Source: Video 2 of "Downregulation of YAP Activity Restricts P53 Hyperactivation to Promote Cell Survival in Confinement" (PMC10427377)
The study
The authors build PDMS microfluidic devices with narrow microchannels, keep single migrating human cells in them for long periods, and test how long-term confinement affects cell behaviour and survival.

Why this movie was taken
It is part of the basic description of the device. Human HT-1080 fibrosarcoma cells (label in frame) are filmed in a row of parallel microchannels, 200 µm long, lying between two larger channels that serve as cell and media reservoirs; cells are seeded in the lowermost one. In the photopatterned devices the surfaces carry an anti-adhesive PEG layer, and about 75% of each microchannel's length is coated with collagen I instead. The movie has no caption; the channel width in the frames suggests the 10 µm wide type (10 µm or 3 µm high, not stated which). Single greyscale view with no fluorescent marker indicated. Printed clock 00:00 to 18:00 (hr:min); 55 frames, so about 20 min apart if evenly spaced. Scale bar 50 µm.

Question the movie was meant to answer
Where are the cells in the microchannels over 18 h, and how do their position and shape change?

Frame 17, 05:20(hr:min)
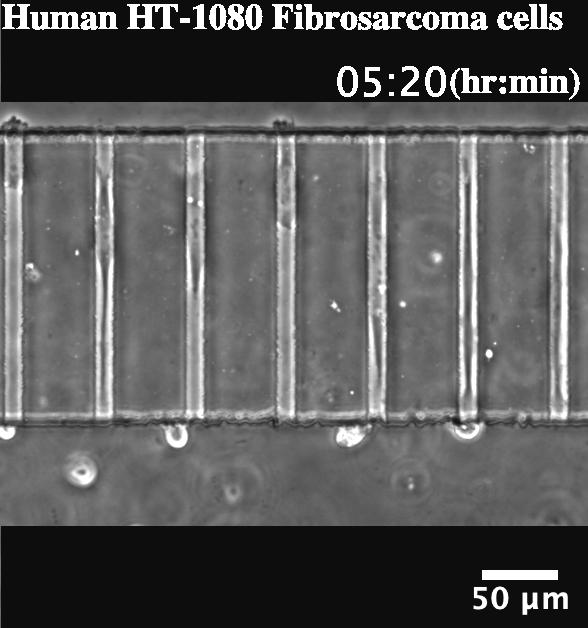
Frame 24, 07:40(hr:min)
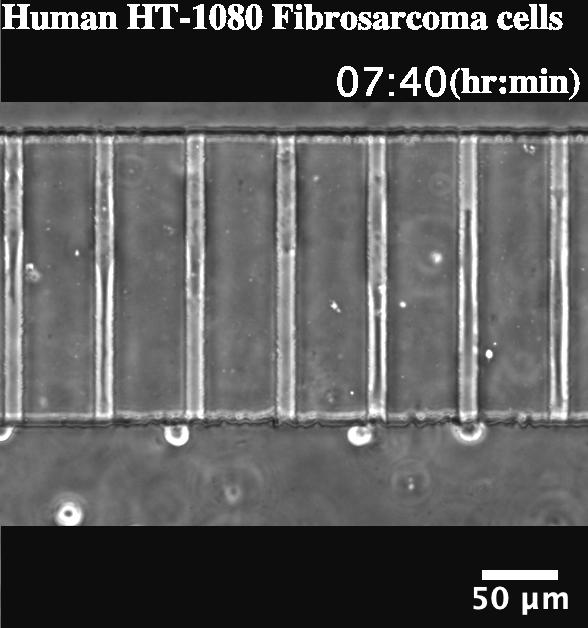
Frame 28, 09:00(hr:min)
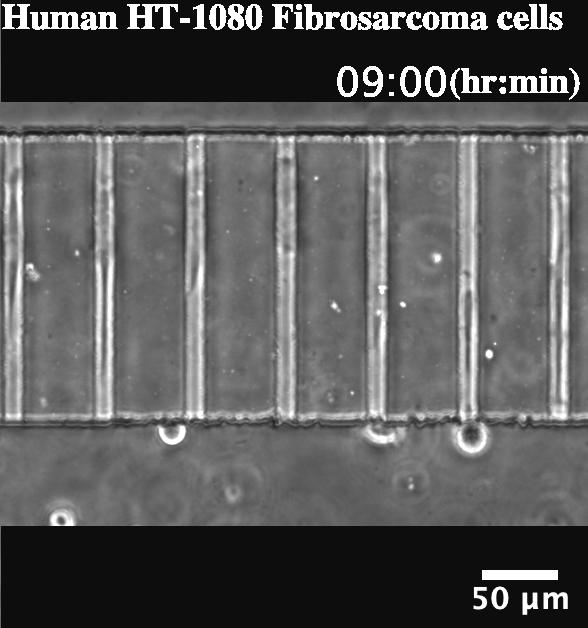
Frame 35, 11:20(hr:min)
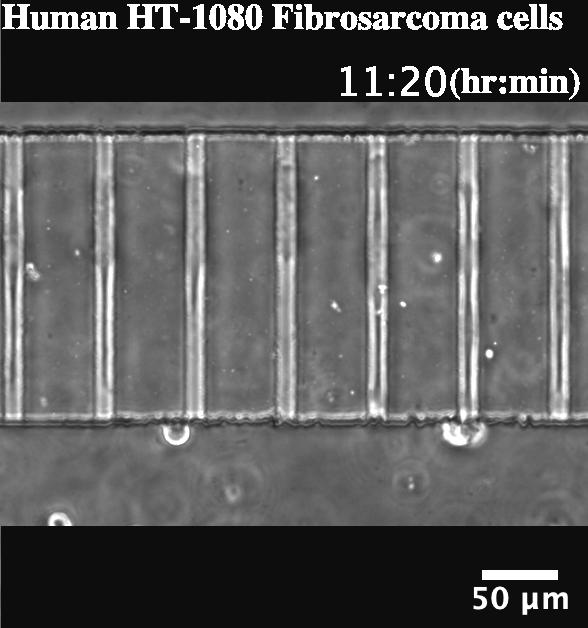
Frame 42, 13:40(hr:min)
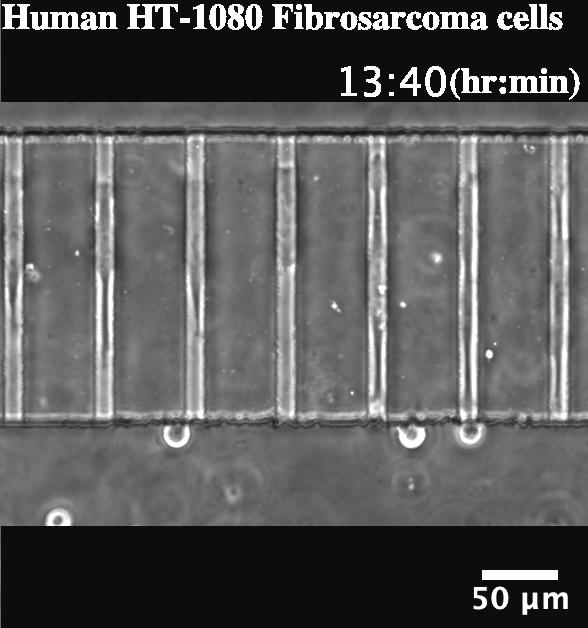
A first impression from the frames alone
A cell leaves a long thin strand in the channel while it rounds outside and probably divides, then the strand path is refilled very fast. Seen: thick material leaves the channel while a sphere about 16 µm wide forms at the mouth by 09:00. A thin strand stays in the seeding half. Two bodies are present at 09:40. By 10:00 the slender far tip has re-extended about 60 µm within one interval, and thick material has re-entered the mouth. Established: mitotic cells can stay tethered by retraction fibres that guide daughter re-spreading. Inference: the channel strand may act as a spatial memory letting a cell leave confinement to divide and send a daughter back. About 60 µm in 20 min (about 3 µm/min) is much faster than most end movements in this movie.

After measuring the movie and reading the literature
Cell divides at channel mouth; daughter enters
In one of one such events seen, a cancer cell at the mouth of a narrow channel keeps a thin strand inside while its body rounds up and probably divides outside, and a body, probably one daughter, then moves into the channel.

One HT-1080 cell, in 1 of 6 channels examined, probably divides at its channel mouth while part of it stays inside. No nuclear or membrane label exists, so mitosis, strand continuity and daughter identity are inferred, and the idea that the strand is a memory is untested.

A phase-bright body sits at mouth 6 from frame 1 with a long process in the channel. The cell is straddling the mouth, or there are two cells. From frame 24 to 28 the tip of the process withdraws about 41 µm in 80 min. Thick material lies over 42-45 µm of channel in frames 24-26, falls to background in frames 28-30, and returns over 33-36 µm at frames 31-32, beginning at the mouth. While it is gone, the mouth body is a smooth sphere 16-17 µm wide, and a control mouth stays unchanged. A strand about 2.6 µm wide remains. At frame 30 two bodies lie along the channel axis, with the neighbour separate. The measurable one is 0.77 of the sphere's width; halving the volume predicts 0.79. Afterwards one body moves up the channel and one stays outside.

Several measurements go against a simple story. Early frames show channel material together with a mouth body, so two cells are possible. Tip position and sphere size are only weakly correlated (r = 0.50). The thickness test misses motionless cells. Retraction begins hours before the split. The claimed 60 µm jump is about 40 µm, and another cell's tail moves about 56 µm in one interval.

The sequence was not seen in either of the two other movies; s003 has one probable division on the reservoir wall, useful only as a reference for appearance.

The paper counts division inside channels, plots it near zero for HT-1080 in 10x3 µm channels, and excludes dividing cells from entrapment and velocity. It does not mention division at a mouth in the text, figures and supplement read. The 10x3 assignment of this movie is inference.

Daughters respreading along retraction fibres is established, and elongated division of HT-1080 in confinement has been described. What is left as new is the setting: division at the entrance, ending with one body inside and one outside. Walls and collagen alone could guide that body. Whether such divisions bring cells into tight spaces more often needs nuclear-labelled cells at 2-5 min intervals and counts over many mouths.

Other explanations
1. Two cells from the start: a resident backs out, meets the mouth cell, and one re-enters, with no division. For: mouth body and channel material coexist from frame 1. Against: one smooth ring, not two, at 28-29, then a body 0.77 of its width. About 15-20%.
2. A resident owns the strand while the mouth cell divides on its own. For: flat still cells can escape the flank test. Against: no thick segment at 28-30 and the channel empties as the sphere grows. About 10-15%; overlaps with the 75% for division.
3. Large bleb or cell pinched without division. For: vertically confined HT-1080 cells often bleb. Against: two refractile bodies, then one inside and one outside. About 5-10%.
4. Neighbour is the second body: excluded at frame 30.
5. Drift or focus: drift is small and the control mouth flat.
6. Strand as passive retraction fibre or residual process rather than an active memory: not separable, and the simpler reading.

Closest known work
Nearest: PMC7614879 (passages read). It states, citing earlier work, that retraction fibres persist through mitosis, store interphase shape, and guide daughters back into the mother's footprint; oncogenic Ras breaks them. Same: tether and respreading. Differs: MCF10A cells, no channel entry.
PMC4872764 (passages read): HT-1080 in 3D collagen mostly divide elongated, more than 95% withdraw protrusions first, and elongated division is reproduced in collagen-coated microchannels. Same: cell line and confinement. Differs: here a round body outside with a strand kept inside.
PMC7619237 (passages read): endothelial cells with long processes can keep their shape through mitosis. Same: a retained process. Differs: here the body rounds.
PMC3382600 (not opened; opening seen): confinement raises asymmetric and multi-daughter division.
Left as new: only the setting, a straddling cell at a channel mouth ending with one body inside and one outside. Nine searches returned no such case; they cover titles and abstracts only.

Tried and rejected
Neighbour as second body: rejected at frame 30. Exceptional speed: rejected; about 40 µm rather than 60 µm, and another cell end moves faster. 'Cell leaves the channel whole': rejected, a body is at the mouth from frame 1. Tight coupling of tip and sphere: not supported (r = 0.50). Metaphase plate at frame 29: not resolvable. Automatic tip tracking is noisy (10-35 µm jumps elsewhere), so the tip was read on a ruler.

